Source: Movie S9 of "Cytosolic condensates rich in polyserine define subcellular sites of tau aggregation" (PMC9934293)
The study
The authors use HEK293 tau biosensor cells, which stably express CFP- and YFP-tagged tau K18 repeat fragment with the P301S mutation. Tau seeds from the brains of tau transgenic (P301S) mice are added, and the authors study where in the cell tau aggregates grow and which cellular assemblies they associate with.

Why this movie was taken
It examines stress granules, cytoplasmic RNA-protein assemblies that form when translation initiation is inhibited. According to the text, cells received tau seeds plus Pateamine A (50 nM), a translation initiation inhibitor, to induce lasting stress granules. Green is tau-YFP. Magenta (called red in the caption) is G3BP1, a stress granule marker; the caption says G3BP1-Halo but the text says mRuby-G3BP1, so the tag is unsure. Blue is probably Hoechst (nuclei). Single panel; printed clock 00:00 to 21:50, apparently h:min, about 10 min per frame. Scale bar 10 µm.

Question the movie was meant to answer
Where and when do tau aggregates appear, and how are they positioned relative to G3BP1 signal over time?

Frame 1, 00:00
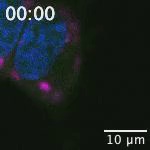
These HEK293 cells carry two systems that could meet in the cytoplasm. One is a pool of soluble tau repeat fragment (K18 P301S), which normally stays dispersed. An aggregated seed that enters the cell can template it into β-sheet-rich assemblies, concentrating tau-YFP into bright foci. The other is the stress granule: Pateamine A is known to disturb the helicase eIF4A and block translation initiation, so ribosomes run off mRNAs and G3BP1 binds the exposed RNA and condenses with it. Because tau is positively charged and binds RNA, a granule could plausibly nurture aggregation, gather an aggregate made elsewhere, or play no part. The order and position of the two signals should help separate these.

At the start, the granules are already there and tau is not visibly aggregated. G3BP1 is concentrated in a compact body about 2–3 µm across in the cytoplasm just beside the nucleus, with a fainter neighbour and further patches around the nuclear edge, so the translation block has probably already taken hold. Tau-YFP is faint and diffuse through cytoplasm and apparently nucleus, with no focus inside or next to any granule. The seeds are unlabelled, so whether they have entered this cell cannot be seen.

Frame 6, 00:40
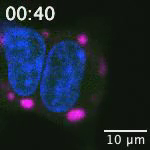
The stress granules are still maturing, with small G3BP1 condensates gathering into fewer, larger ones. Beneath the nucleus nearer the cell's free edge, a cluster of three bodies at 00:10 becomes a large granule with a small partner by 00:20. These join into an elongated body at 00:30 and an oval about 4.5 by 3 µm at 00:40. That sequence suggests liquid-like fusion and rounding. The granule beside the neighbouring nucleus also becomes more compact, while a smaller body stays separate, and scattered patches near the upper nuclear edge give way to one distinct granule.

Continued release of mRNA from ribosomes probably feeds this growth, and in other cells microtubule motors help bring granules together. The brighter G3BP1 could partly reflect a change in focal plane as the cells shift.

Tau-YFP remains diffuse, with no focus inside or beside even the largest granule. A micrometre-scale granule is therefore not enough to produce visible tau aggregation within 40 minutes.

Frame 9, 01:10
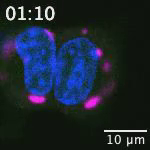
The stress granules persist and continue to reshape, behaving like soft condensates squeezed between the nucleus and surrounding cytoplasm. The largest granule goes from oval to two-lobed at 00:50, then to a pear shape and finally a smooth ellipse about 4 µm long, tilted beside the nuclear edge. A second granule probably joined and was absorbed, although the original body could have been stretched. The granule beneath the neighbouring nucleus flattens against it, while its small companion fades by 01:00 and is gone at 01:10, through fusion or by leaving the focal plane. Final shape therefore reflects crowding or cytoskeletal forces as well as surface tension, so the rounding noted earlier was not an endpoint.

Smaller G3BP1 bodies become visible around the upper nuclear edges, perhaps by drifting into focus as the cells move.

Tau-YFP is still diffuse, neither enriched in granules nor forming foci at their surfaces: at 70 minutes, G3BP1 condensation and visible tau aggregation remain uncoupled.

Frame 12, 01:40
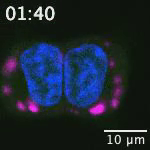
The stress granules now settle into a population of different sizes instead of merging into one. Along the outer cytoplasm of one cell, a faint G3BP1 arc at 01:10 and 01:20 resolves by 01:30 into a string of small bodies, still separate at 01:40 beside the large granule. The arc was probably partly out-of-focus granules, so new condensation is not required. The large granule lengthens toward this arc, then becomes compact again, about 4 µm long. It may be exchanging material with it, but no fusion is clear.

In the neighbouring cell, the flattened granule trails outward at 01:30 and becomes two bodies by 01:40. Shear from the shifting nucleus may have split it, or a second granule may have come into focus. The earlier picture of steady gathering into fewer, larger granules was therefore too simple.

Tau-YFP remains diffuse at 100 minutes, even with many granule surfaces available, so any templating by seeds is still below detection.

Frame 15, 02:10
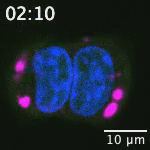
The stress granules are gathering again, so my last note, that they were settling into a population of different sizes, was premature. In one cell, the string of small G3BP1 bodies gives way to a single elongated granule by 01:50, which shortens into a near-round body about 2.5 µm across. It now lies against the large elliptical granule without having clearly merged. In the neighbouring cell, the two bodies by the nucleus appear joined at 01:50, form a dumbbell with a dim bridge at 02:00 and become one notched, heart-shaped granule by 02:10.

Joining followed by shortening fits fusion driven by surface tension. The remaining notch suggests relaxation takes minutes, as expected of a viscous RNA-protein network. Transport along microtubules could bring granules together, though cell movement could also do so. Changing focus probably explains the flicker of the outer granule.

Tau-YFP stays diffuse at 130 minutes, with no focus in or beside the merging granules, so coalescence itself does not visibly trigger aggregation.

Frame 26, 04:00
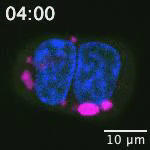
The stress granules stay assembled for nearly two more hours, consistent with Pateamine A holding initiation blocked, while the moving nuclei press on and deform them. In one cell, the two adjoining granules look like a single elongated body along the nuclear edge at 02:50. A large granule and a smaller partner are distinct again by 03:10, and the large one rounds from a lens to an oval about 5 by 3 µm. Partial fusion is possible, but so is overlap, because a partner persists at 04:00.

In the neighbouring cell, the upper granule becomes wedge-shaped against an indented nucleus at 03:10, then blurs across its edge and fades to small remnants, while the lower one dims. The upper granule probably slid above or below the nucleus, out of focus; dissolution is less likely since the other cell's granules stay bright. The overlap need not mean G3BP1 entered the nucleus.

Tau-YFP remains diffuse at four hours, without visible foci, so prolonged granule persistence has still not produced detectable aggregation.

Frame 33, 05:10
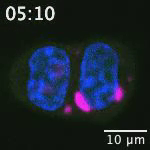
The nuclei are probably rearranging the stress granules now, driving them apart more than together. The large G3BP1 granule and its partner, nearly touching beneath one nucleus at 04:00, are already parting at 04:10, and the rounded end of that nucleus then extends between them. The separation is not steady: at 04:40, with both beneath the nucleus, their centres are again only about 5 µm apart. By 05:10 they flank it at about 8.5 µm, against 4 µm at 04:00. This weakens my suggestion of partial fusion: they were probably distinct granules in contact.

As the nuclei draw apart, the large granule sits at the mouth of the cleft and changes from oval to teardrop to a curved body pressed along the nuclear edge. It stays bright throughout, so it deforms without visibly dissolving, still soft after five hours.

Beside the other nucleus, the outer granules dim and overlap its edge before disappearing. Faint G3BP1 haze is left over the nucleus, most likely granules above or below focus, while one small sharp granule stands near its lower corner at 05:10.

Tau-YFP remains diffuse, with no foci in the granules or the newly opened cytoplasm.

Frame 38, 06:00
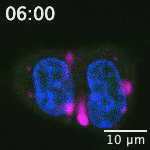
The stress granules around the neighbouring nucleus come back into view, which partly supports my earlier reading that they had slipped out of focus. At its upper corner, the G3BP1 haze over the nucleus shifts to the edge by 05:40 and is followed by a granule there at 05:50, while small bodies appear along its outer side. The lower corner is less clear: a sharp granule about 2 µm across was already outside it at 05:20, at the same time as haze over the nucleus, so the granule seen at 05:40 need not have come from that haze. G3BP1 still most likely lay above or below the nucleus, not inside it.

The large granule recovers from a curved body to a teardrop and then a plump oval by 05:40, so its bend was reversible, as in a soft condensate. From 05:50 it narrows in the cleft, with a dim tail giving a length of nearly 7 µm at 06:00. Squeezing or shear could draw it out, though tilt out of focus could also dim the tail. At 05:40 it comes within about 0.5 µm of the neighbour's granule, yet the two are apart again at 06:00; a plasma membrane may separate them.

Tau-YFP remains diffuse at six hours, without visible foci.

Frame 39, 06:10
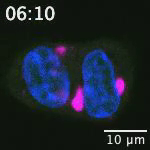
The stress granules are again being repositioned and reshaped as both nuclei shift together and the neighbouring nucleus tilts. The large G3BP1 granule in the cleft goes from a bright head with a dim tail to a solid teardrop about 6 by 2.5 µm, lying along one nucleus. Because the tail is now nearly as bright as the head, its earlier dimness was probably tilt out of focus more than thinning by shear, although flow back into the main body could also contribute.

The neighbour's lower granule is no longer distinct, and a faint G3BP1 haze lies over that corner of its nucleus. It most likely slid above or below the nucleus again. Fusion with the large granule is less likely, since the haze remains where the granule had been. On the far side of the other nucleus, the granule is a compact oval and its small partner is no longer visible, through merger or loss of focus.

Tau-YFP remains diffuse, with no foci at any granule.

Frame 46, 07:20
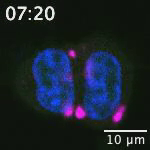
The large stress granule has probably been pulled in two, since squeezing and shear between the nuclei can stretch a soft condensate faster than surface tension rounds it up. In the cleft, the G3BP1 body lengthens to about 7 µm at 06:20 and has a broad base and thin tail at 06:30. At 06:40 a narrow neck sets off a round base about 2.5 µm across from a spindle about 5 µm long, and by 06:50 two separate bodies lie along the same nucleus, with the neighbouring nucleus bulging toward the gap. Necking followed by separation supports scission, although a second granule moving into focus in contact with the first would look similar. A body at the top of the cleft, probably the upper fragment, is rounded and about 4 by 3 µm at 07:00, still liquid-like. It bends against the nucleus at 07:10, then leaves only haze over the nuclear edge, probably out of focus. The lower one becomes a compact body about 2.5 µm across.

The neighbour's lower granule reappears at 07:10, supporting loss of focus over fusion. It now lies beside the lower fragment without merging, as a membrane between them would explain.

Tau-YFP remains diffuse, without foci, even around newly divided granules.

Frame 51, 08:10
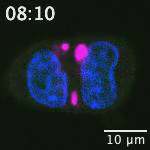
The stress granules are now probably being carried around the neighbouring nuclear surfaces and remodelled as they go. The outer granule flattens to about 4 µm beneath its nucleus at 07:30. By 07:40 that position is empty and a larger G3BP1 body fills the bottom of the cleft, so the granule may have slid round and joined it. Nuclear rotation or cytoskeletal flow could drive this, but ten-minute sampling leaves identities uncertain, and movement through focus could mimic it.

At 07:50 the cleft body resolves into two, with a faint trail leading up toward a granule that has returned at the top of the cleft, close to where the upper fragment was lost from view. By 08:00 a bright body with a dimmer tail stretches about 7 µm along the nucleus, and by 08:10 a bright oval about 4.5 by 3 µm stands at the top. The returned granule has probably taken up material from below and rounded, so these granules still seem fluid after eight hours. The smaller body left below stays narrow in the cleft.

Tau-YFP remains diffuse, without foci in or beside the re-formed granule.

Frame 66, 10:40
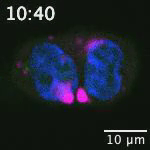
Tau aggregation has probably begun, and its first visible foci lie clear of the large stress granules. Two tau-YFP foci about 1 µm across stand out from the diffuse pool at 10:10. One is at the outer edge of the left-hand nucleus, more than 3 µm from any visible G3BP1 body. The fainter one lies in the cleft between the nuclei, about 2 µm from the nearest large granule. Seeds templating local assembly would look like this. The outer one is a short curved deposit at 10:20 and, probably the same one, lies about 1 µm from tiny G3BP1 bodies at 10:40, so that closeness came after the focus. The cleft focus is no longer distinct. Such faint specks need to persist to be convincing.

The large granules show no tau enrichment. They keep moving and deforming: the upper pair disappears by 08:30, a blurred G3BP1 streak lines the cleft at 09:50, and a three-lobed body stands at its top at 10:10 before becoming haze over the nucleus, probably partly out of focus. Size and age alone therefore do not make a granule the favoured site.

The tau-YFP outline around both nuclei is continuous at 10:40 but steps down between them at 09:40, so two pressed-together cells and one binucleate cell both remain possible.

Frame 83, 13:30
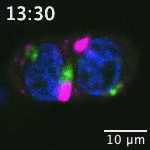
Tau aggregation is now clearly under way, as expected when seeded assemblies keep recruiting soluble tau. Diffuse tau-YFP in the nuclei is about 40% weaker than at 10:40, so the aggregates are probably drawing it down.

Tau builds at two kinds of place. Near granules, it gathers beside the left nucleus just above its large granule from 11:00, and from 11:10 at the tip of the cleft granule. Away from them, foci appear along the outer and lower edges of the right nucleus from 11:30, 6–9 µm from any large granule though with small G3BP1 specks about, and the lower one is bright by 13:00. By 13:30 three deposits stand out: one bordering the large granule, another beside small G3BP1 bodies at the left nucleus's outer edge, and the one under the right nucleus.

The cleft focus overlaps a granule's edge from 12:20 to 12:40 and sits at its lower end at 12:50. From 13:00 it is gone and the granule shows no tau, so this contact was temporary or lost from focus. Granules thus precede aggregates by hours, but contact is neither universal nor sufficient, and at least some aggregates seem to start without a large granule.

The cleft granule probably moved upward, joined another and rounded into an oval by 13:00, so granules still appear fluid. My earlier doubt that the faint foci marked real aggregation is now weaker.

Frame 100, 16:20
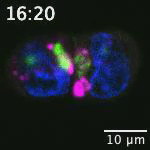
The growing tau aggregate behaves as if attached to its stress granule, weakening chance crowding as the explanation for this pair. The cleft deposit caps the large G3BP1 body from 13:30 to 15:50, staying joined end to end as the pair tilts with the left nucleus. It lengthens to about 6 µm by 15:20 and 7 µm by 16:20, while diffuse tau-YFP in the nuclei falls by about half, so soluble tau is probably still being recruited. Where along the deposit it adds cannot be told.

At 16:20 tau and G3BP1 overlap across the deposit's lower half, leaving a G3BP1 sliver at one side. Tau may be penetrating or wrapping the granule, though tilt could superimpose them. Meanwhile, small bodies near the right nucleus have become a large granule with a partner, probably by fusion.

Beside them, a second tau deposit grows from 14:20 into a coarse cluster of intermixed tau and G3BP1, so aggregates do not only lie against granules. The left outer deposit persists without a consistent large granule partner. The one under the right nucleus, also without a large granule, fades from 14:20 and is gone by 15:00, probably out of focus because compact aggregates rarely dissolve so fast. Sustained contact is therefore still not universal.

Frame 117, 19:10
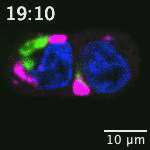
The tau aggregate stays joined to its stress granule as it moves, which strengthens the case for physical attachment. Between 16:30 and 17:00 the rod and its G3BP1 strip swing round together over the left nucleus, and from 17:20 G3BP1 caps one end. The rod barely lengthens, from about 7 µm at 16:20 to 7.5 µm at 18:50, and diffuse nuclear tau-YFP is now low and nearly level. Growth is probably slowing because little soluble tau is left. The overlap shrinks to a narrow zone at the junction and then to a sharp end-to-end border, so my suggestion that tau was penetrating the granule is weaker; tilt probably superimposed them, though limited mixing at the interface is possible. The solid-like aggregate keeps its rod form while the granule changes from a strip to a compact cap, as expected of a softer condensate.

The left outer deposit, which lacked a consistent partner, is joined by small G3BP1 bodies from about 17:00, then by a large granule at 18:40 that curves against it by 19:10. That contact came hours after the deposit formed, favouring docking here. It also touches the rod by 19:00. In the cleft, the mixed cluster persists at 18:20, shrinks at 18:30 and is gone at 18:40, probably out of focus, while a small tau tip now sits on the lower granule.

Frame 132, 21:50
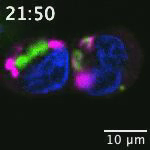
Tau aggregates and stress granules end the movie as linked but mostly distinct bodies. Around the left nucleus, the rod and the outer deposit line up into one continuous tau body by 19:30, through joining or by tilting into the same plane. At 21:50 it is about 9.5 µm long with G3BP1 at both ends, close to the two pieces placed end to end, and its total tau signal has hardly changed since 19:10, so growth has probably stopped. The overlap at one junction at 20:30 and 20:50 sharpens again, so any mixing is probably confined to the interface.

In the cleft, tau beside the large granule becomes clearer from 20:30, and mixed tau–G3BP1 patches reappear by 21:10. This supports loss of focus for the earlier cluster, and shows that separation is not universal. The right nucleus becomes notched facing these assemblies, which may press on it. A small tau focus at its far side carries faint G3BP1 signal but has no distinct granule beside it.

Overall, granules preceded visible aggregates by about ten hours. Some tau foci began at a granule's edge and others micrometres from any large granule, and the outer deposit gained its granule only later. Independent nucleation with later docking explains much of this; growth at granule surfaces remains possible for the largest aggregate.

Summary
Pateamine A blocks translation initiation, and the untranslated mRNA probably sustains G3BP1 condensates, while tau seeds template diffuse tau-YFP into aggregates. Stress granules were present at 00:00, before any visible tau focus. Over the next ten hours they stayed assembled, with apparent joining and rounding (about 02:10), repeated deformation beside the moving nuclei (about 05:10–08:10) and one probable splitting (06:40–06:50), as expected of soft condensates. Some apparent losses were probably granules leaving focus.

Tau stayed diffuse until faint foci appeared at 10:10, 2 µm or more from the large granules. By 13:30 three deposits were clear, one bordering a large granule. That aggregate stayed joined to its granule while the nucleus tilted, reached about 7 µm by 16:20, then nearly stopped growing as diffuse tau ran low. At 21:50 a continuous tau body about 9.5 µm long lies along the left nucleus with G3BP1 at both ends, while mixed patches lie beside the right nucleus.

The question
The movie answers this partly. Timing is fairly clear: G3BP1 granules precede visible tau by about ten hours, with tentative foci at 10:10–10:40 and definite aggregates by 13:00–13:30. Starting positions are mixed. The outer focus by the left nucleus began more than 3 µm from any visible G3BP1 body (10:10–10:20), and those by the right nucleus began 6–9 µm from large granules (11:30–12:30), while two others appeared at granule edges (11:00–11:10). Later, the largest aggregates lie in sustained contact with granules, mostly side by side or end to end (13:30–15:50, 19:10, 21:50), and the outer deposit gained its granule hours after forming. Some tau and G3BP1 overlap or intermix (16:20, 21:10–21:50). This fits aggregates that can start without large granules and then dock. In the study's second example (Movie S10), a tau focus likewise appears in open cytoplasm, several µm from the bright granules, before any contact. Surface growth at the granule cannot be excluded for the largest aggregate, whose first tau was already beside G3BP1 in a crowded cleft. The field is small, single-plane and lacks a comparison without granules, so out-of-plane contacts and any effect of granules on growth stay open.

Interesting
1. The aggregates seem to drain a shared soluble pool, including nuclear tau. Diffuse nuclear tau-YFP declines slowly before aggregation, then falls about five times faster from 11:20 and levels off near 17:00 at roughly a fifth of its 10:40 value, as rod growth slows. In Movie S10 the aggregating cell's nucleus loses most of its tau signal in the hours after its focus appears, while a neighbour without visible aggregates changes little, which argues against bleaching. Pateamine A binds eIF4A irreversibly and keeps translation blocked (PMC5744162), so the pool may not be replenished. Confidence is fairly high for depletion. Whole-cell volumetric quantification with and without Pateamine A would show whether blocked synthesis caps aggregate size.

2. Tau and G3BP1 meet in two ways at 21:50: sharp end-on caps around the left nucleus and mixed patches by the right. Granule material may adhere selectively to rod ends, or mixed patches may be an earlier or different aggregate state. Confidence is moderate for the pattern, low for the cause. Three-dimensional super-resolution, correlative electron microscopy and G3BP1 photobleaching recovery at each interface could distinguish these.

3. The right nucleus is notched facing the mixed assemblies. They might press on it or disturb its envelope, but nuclei were already indented before aggregates appeared, so confidence is low. Lamin imaging in seeded and unseeded cells, with and without Pateamine A, would separate aggregate effects from drug effects.

